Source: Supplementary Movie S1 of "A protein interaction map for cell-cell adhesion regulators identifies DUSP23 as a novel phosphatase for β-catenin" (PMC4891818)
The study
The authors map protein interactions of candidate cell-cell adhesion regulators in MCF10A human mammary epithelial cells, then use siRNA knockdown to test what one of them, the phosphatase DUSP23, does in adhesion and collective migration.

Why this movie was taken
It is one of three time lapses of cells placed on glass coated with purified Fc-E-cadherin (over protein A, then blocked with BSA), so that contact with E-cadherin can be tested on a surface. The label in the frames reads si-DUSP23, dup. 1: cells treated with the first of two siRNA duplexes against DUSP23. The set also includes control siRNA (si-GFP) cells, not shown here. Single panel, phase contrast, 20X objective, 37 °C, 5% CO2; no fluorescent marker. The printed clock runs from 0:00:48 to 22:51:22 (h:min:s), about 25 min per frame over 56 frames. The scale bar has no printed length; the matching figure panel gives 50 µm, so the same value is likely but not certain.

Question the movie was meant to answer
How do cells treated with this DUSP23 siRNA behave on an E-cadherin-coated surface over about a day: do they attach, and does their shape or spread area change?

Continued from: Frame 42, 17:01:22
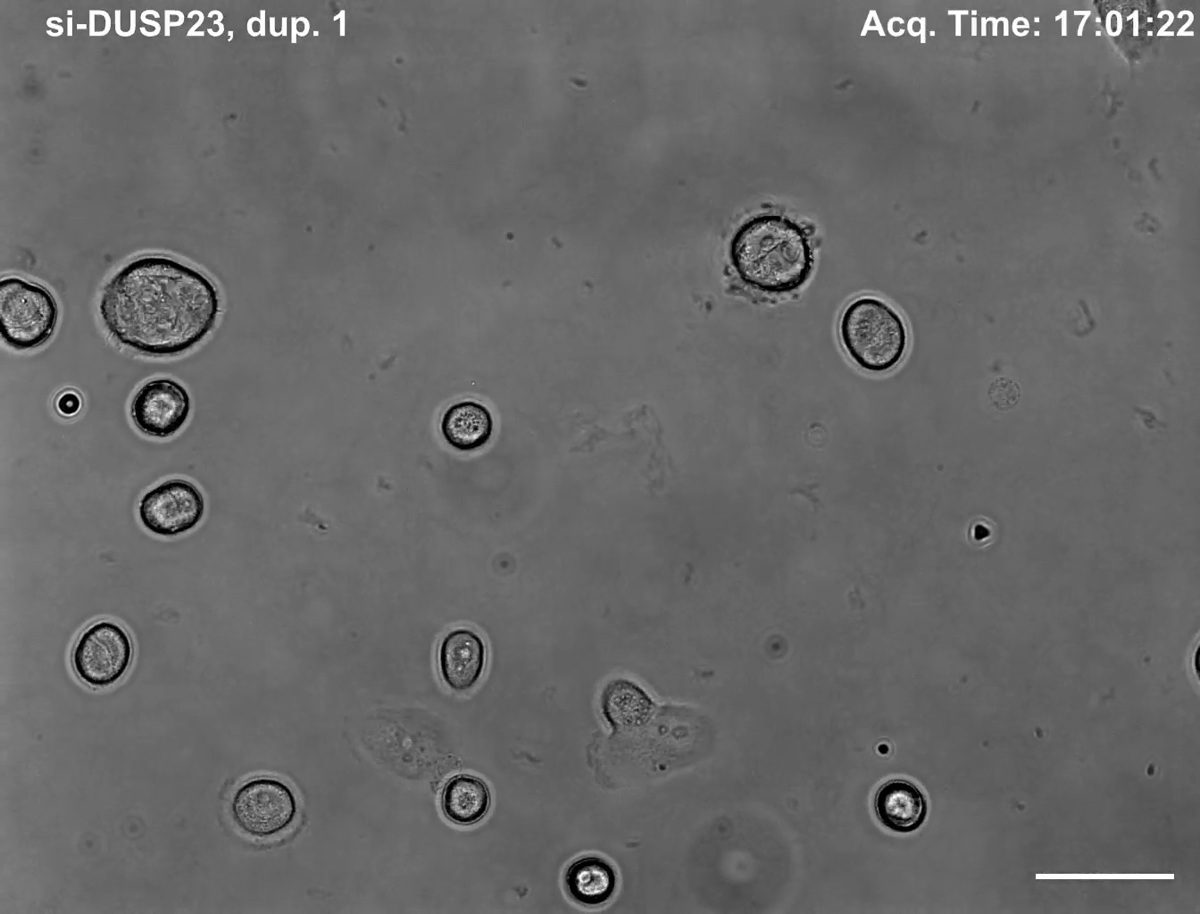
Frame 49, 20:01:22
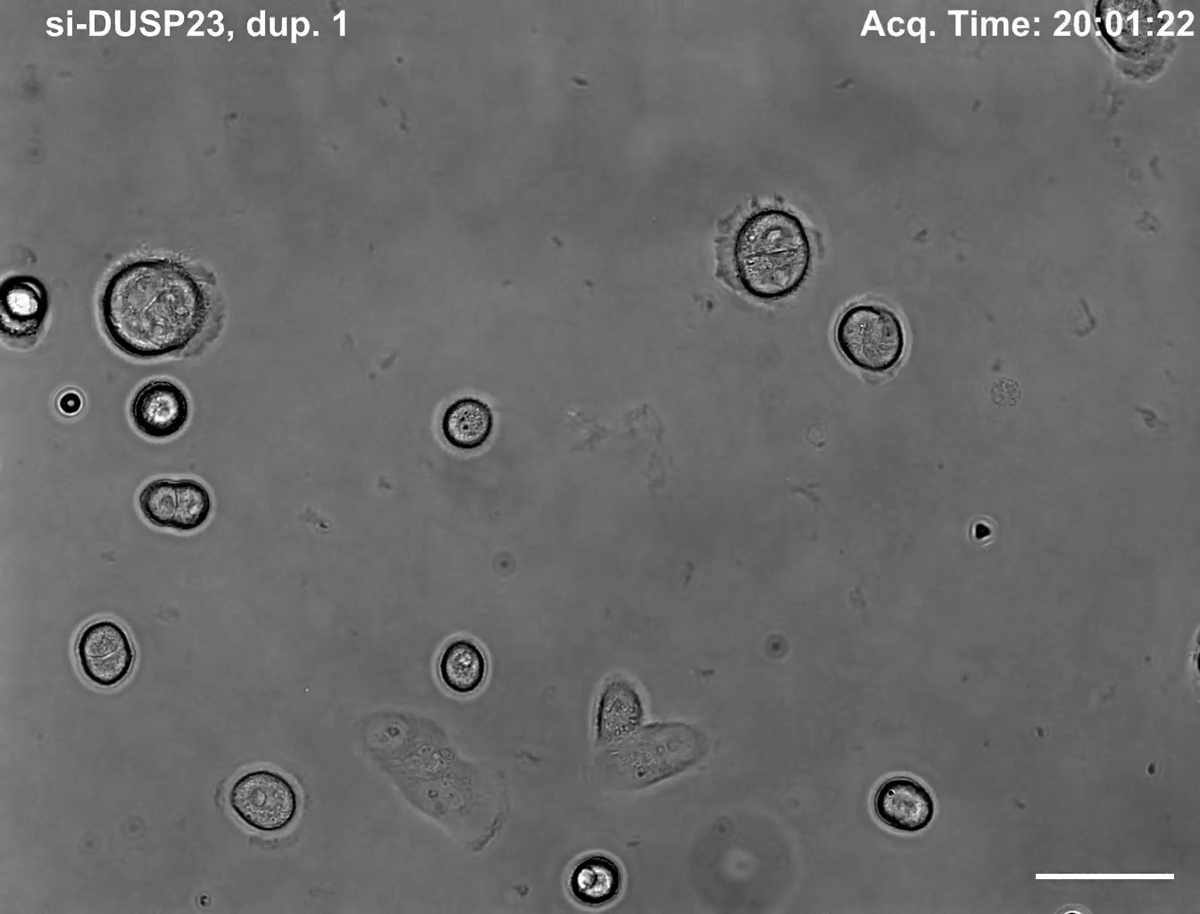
Spreading is now passing from flat cells to round cells that touch them. A round cell at the margin of the earlier pale cell loses its thick rim between 17:01 and 17:21 and flattens beside it, each with a visible nucleus. The two form one low sheet until about 19:01; then one sends a broad, ruffled lamellipodium away from its partner and the pair lengthens by 20:01. In the other pair, the round partner thins more slowly, becoming elongated by 20:01 with a straighter contact, while its flat neighbour draws in its ragged skirt. Neighbour contact probably directs Rac-driven protrusion, although matrix left by the first spreader could do the same.

Compacted doublets stay under tension but are dynamic inside. The seam of one lone doublet steps the same way from frame to frame, passing through more than a right angle in three hours under a rounded outline, so the paired cells probably turn together, as MCF10A cells do in 3D culture. The vacuolated sisters' seam also changes angle, too far between frames to give a direction. Compaction is reversible: the pair at the side edge pushes out a bright lobe by 18:21, and another doublet reopens into two lobes by 19:31. The vacuolated sisters and the trio extend broader fringes, which keep shifting sides without anchoring. Several other cells remain round.

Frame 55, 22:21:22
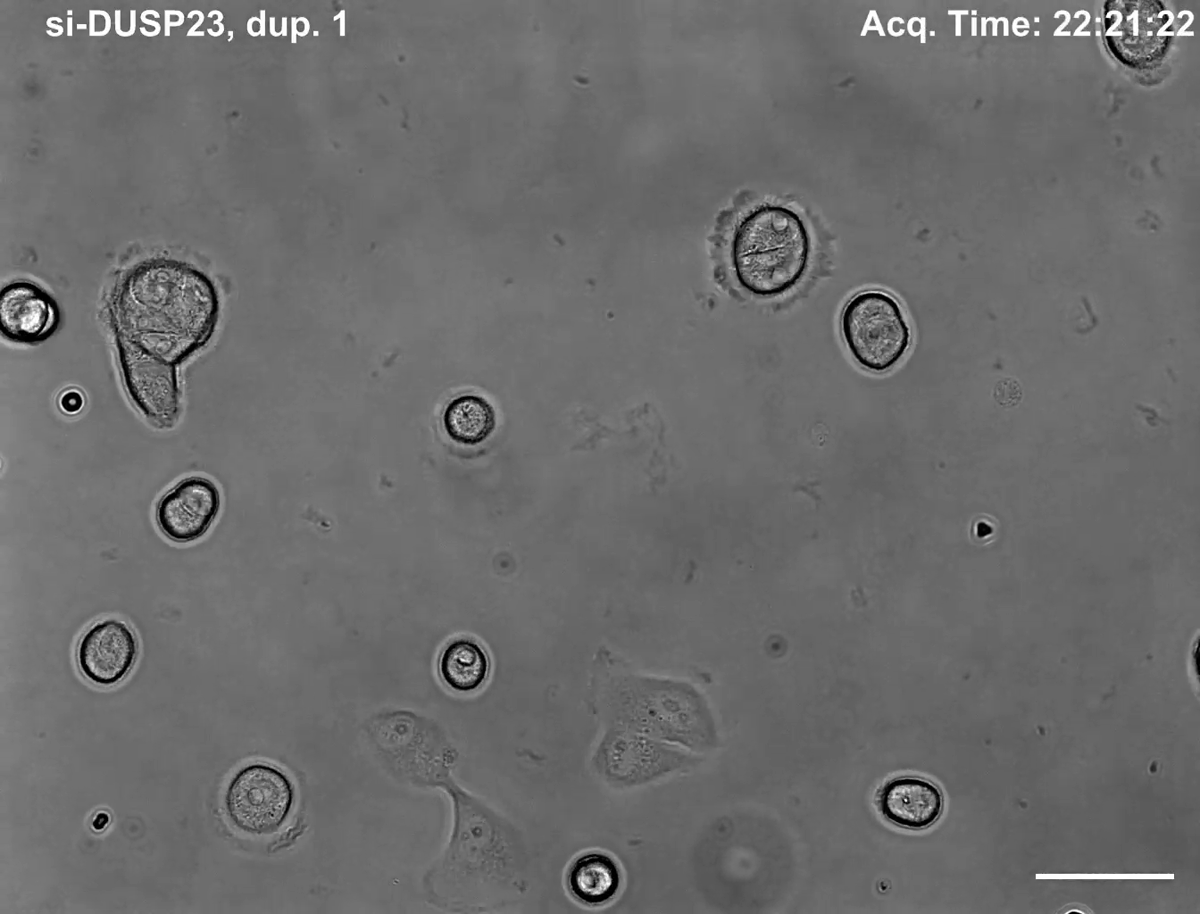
Contact is now drawing a compacted doublet out of its spherical state. The body beneath the trio, formed by the sisters that divided at about 15:41, stays round until 20:41, turns oval by 21:11, and within the next half hour joins the group as an elongated tongue. Whether both sisters form the tongue or one has merged into the group is not visible. By 22:21 its contact with the trio has widened and its free end is ragged and thinner. Cadherin pairing probably lowers tension at the new contact while Rac-driven actin extends the far side, though chance collision may have started it.

In the close flat pair the slow partner keeps thinning until both cells lie low along a shared seam, and the seam swings as they move around each other. The other flat pair pulls apart behind its broad ruffled lamellipodium until only a narrow bridge joins the cells. Traction on the glass probably competes with their junction, implying real adhesion, to E-cadherin or secreted matrix.

The reopened doublet recompacts by 22:01, and the vacuolated sisters' seam keeps turning inside a fringe that still does not spread. The lone doublet's seam, by contrast, holds nearly still until about 21:11, so turning can pause. Most others stay rounded; without the control, this cannot be blamed on DUSP23 loss.

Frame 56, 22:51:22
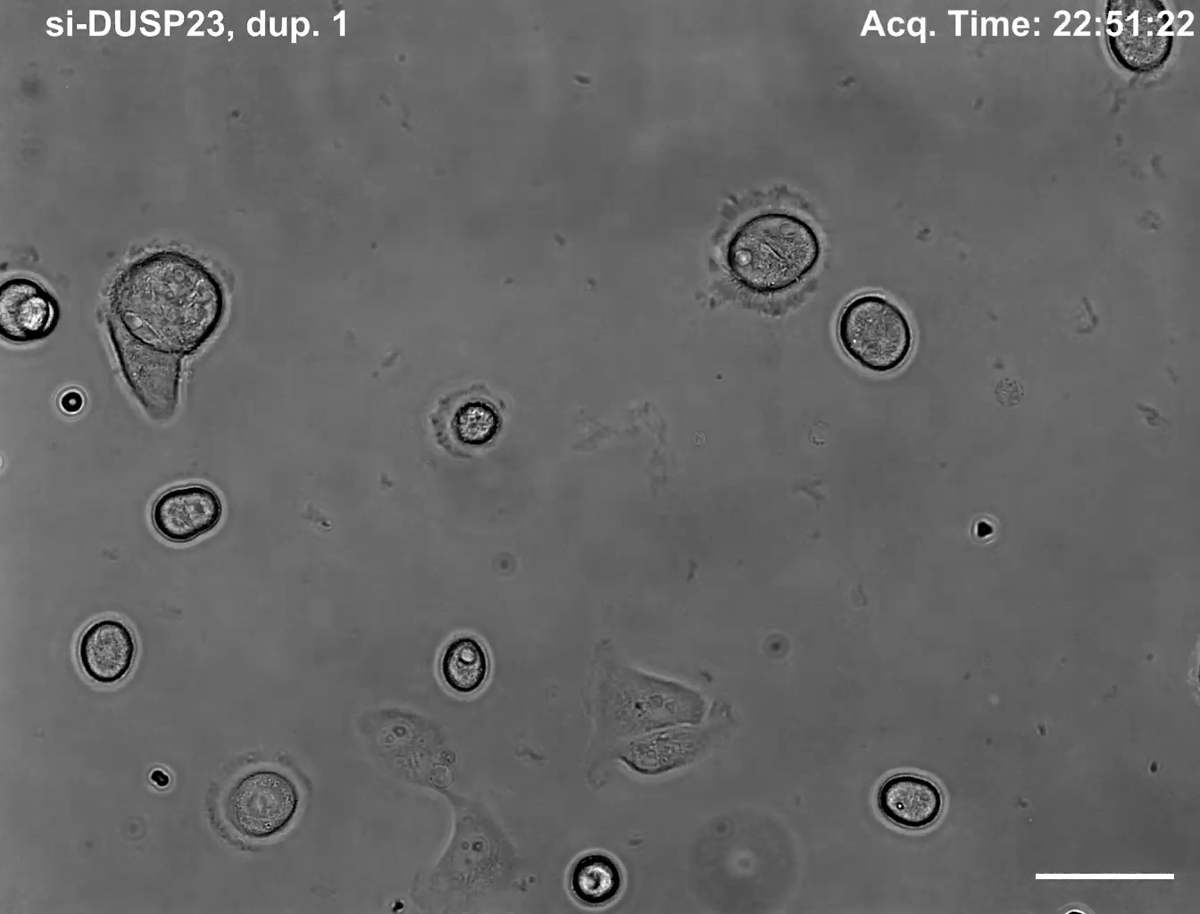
By the last frame the cells have anchored and protruded, but only a few have spread. The newcomer to the trio shows this best: it thins into a wedge, broad where it meets the group and blunt and nearly rimless at its free end, while the trio rounds up beside it. Cortical tension probably still holds the trio together as actin protrusion flattens the newcomer.

Spreading is not permanent. In the close flat pair, the lower cell draws into a narrower, more sharply outlined lens and the seam stands out; contractility has probably pulled it back. The other flat pair keeps its bridge.

The doublet below the trio turns its long axis, and the vacuolated sisters' seam and vacuole shift, supporting whole-pair turning. The lone central cell widens its fringe while its body stays compact, and the low lone cell is ringed by a broad, faint skirt around a still-outlined body, so protrusion alone does not flatten a cell.

After a day most cells remain rounded; judging DUSP23's role still needs the control.

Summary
E-cadherin on these MCF10A cells can bind the coating or a neighbour. Catenins link those bonds to actin, so rounding or spreading depends on the balance between cortical tension and protrusion.

The cells arrived round during the first hour or two, and most held their places from about 2:21. One trio member flattened by 5:01, partly under its neighbours, but the group compacted by 7:21–7:51. At least seven round cells divided between 5:01 and 15:41. Their daughters stayed joined and usually recompacted within one to two hours, probably through cadherin pairing and cortical tension; one daughter spread briefly at 6:41–7:01 before being drawn back.

Lasting flattening began late: a lone cell lost its thick rim from 9:31 and was a low disc by 10:21, and a pair member became a sheet by 13:41–14:01. An upper-edge cell flattened by 16:11. Neighbours of the first two then flattened, one abruptly by 17:21 and one slowly by 22:21, and a doublet that joined the trio formed a wedge by 22:51. Spreading stayed dynamic: one flat pair was stretched to a bridge, while a cell in the other partly retracted. Most cells ended rounded, some with ragged fringes. The coating's own contribution remains untested.

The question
The cells persist on the coated surface: most stay nearly in place from 2:21 to 22:51, which suggests attachment, although weight could also hold them. Traction in the bridged pair at 22:21–22:51 is the best evidence of firm adhesion.

Shape changes are late and uneven. By 22:51 about six cells or cell parts are flat, counting the wedge and the upper-edge cell, while most bodies remain thick-rimmed. The total outlined area, halos included, rises by roughly 45% from 2:51 to 22:21, mostly in that minority.

In the companion si-GFP field, cells in both four-cell chains were already flattening by 3:22, and they grew into broad sheets; outlined area rose by roughly 75%. In the second-duplex field almost nothing flattened: one lone cell became spindle-shaped by 7:51 and was round again by 21:12, and area rose by about 10%. Both knockdown fields therefore spread later or less than the control, which fits a need for DUSP23 in spreading. This is one field per condition, the control cells began in longer chains than the first-duplex cells, several lone control cells also stayed round all day, and knockdown is not shown, so the cause remains open.

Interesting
1. Flattening often appears beside a neighbour: both flat pairs (17:01–22:21), the trio's newcomer (21:11–22:51) and the control chains. Contact, or matrix left by the first spreader, could license protrusion. It is neither required, since the first disc flattened alone, nor sufficient, since the trio and doublets stayed compact. Confidence is moderate for the pattern and low for the cause. Test by seeding isolated and paired cells at matched density, staining for laminin-332 and fibronectin, and blocking β1 integrin.

2. Compacted sisters seem to turn together; their seams change angle from about 8:41 onward, and one lone doublet's seam advances the same way through more than a right angle between 17:01 and 20:01, then pauses. Weak anchorage may permit the rotation seen in 3D culture. Seamed doublets also occur in the control, so compaction is not peculiar to knockdown. I am fairly sure the seams move, less sure that whole pairs rotate. Test with labelled nuclei and membranes, z-stacks every two minutes, and actomyosin inhibition.

3. Fringes surround compact bodies without flattening them, clearly so at 22:51 around the vacuolated sisters and the lone central cell. Protrusion may lack durable adhesion or lose to tension. The observation is firm; the mechanism is a guess. Test with live actin and E-cadherin markers, Fc-only and matrix-coated glass, mild ROCK inhibition, and control and DUSP23-rescued cells.

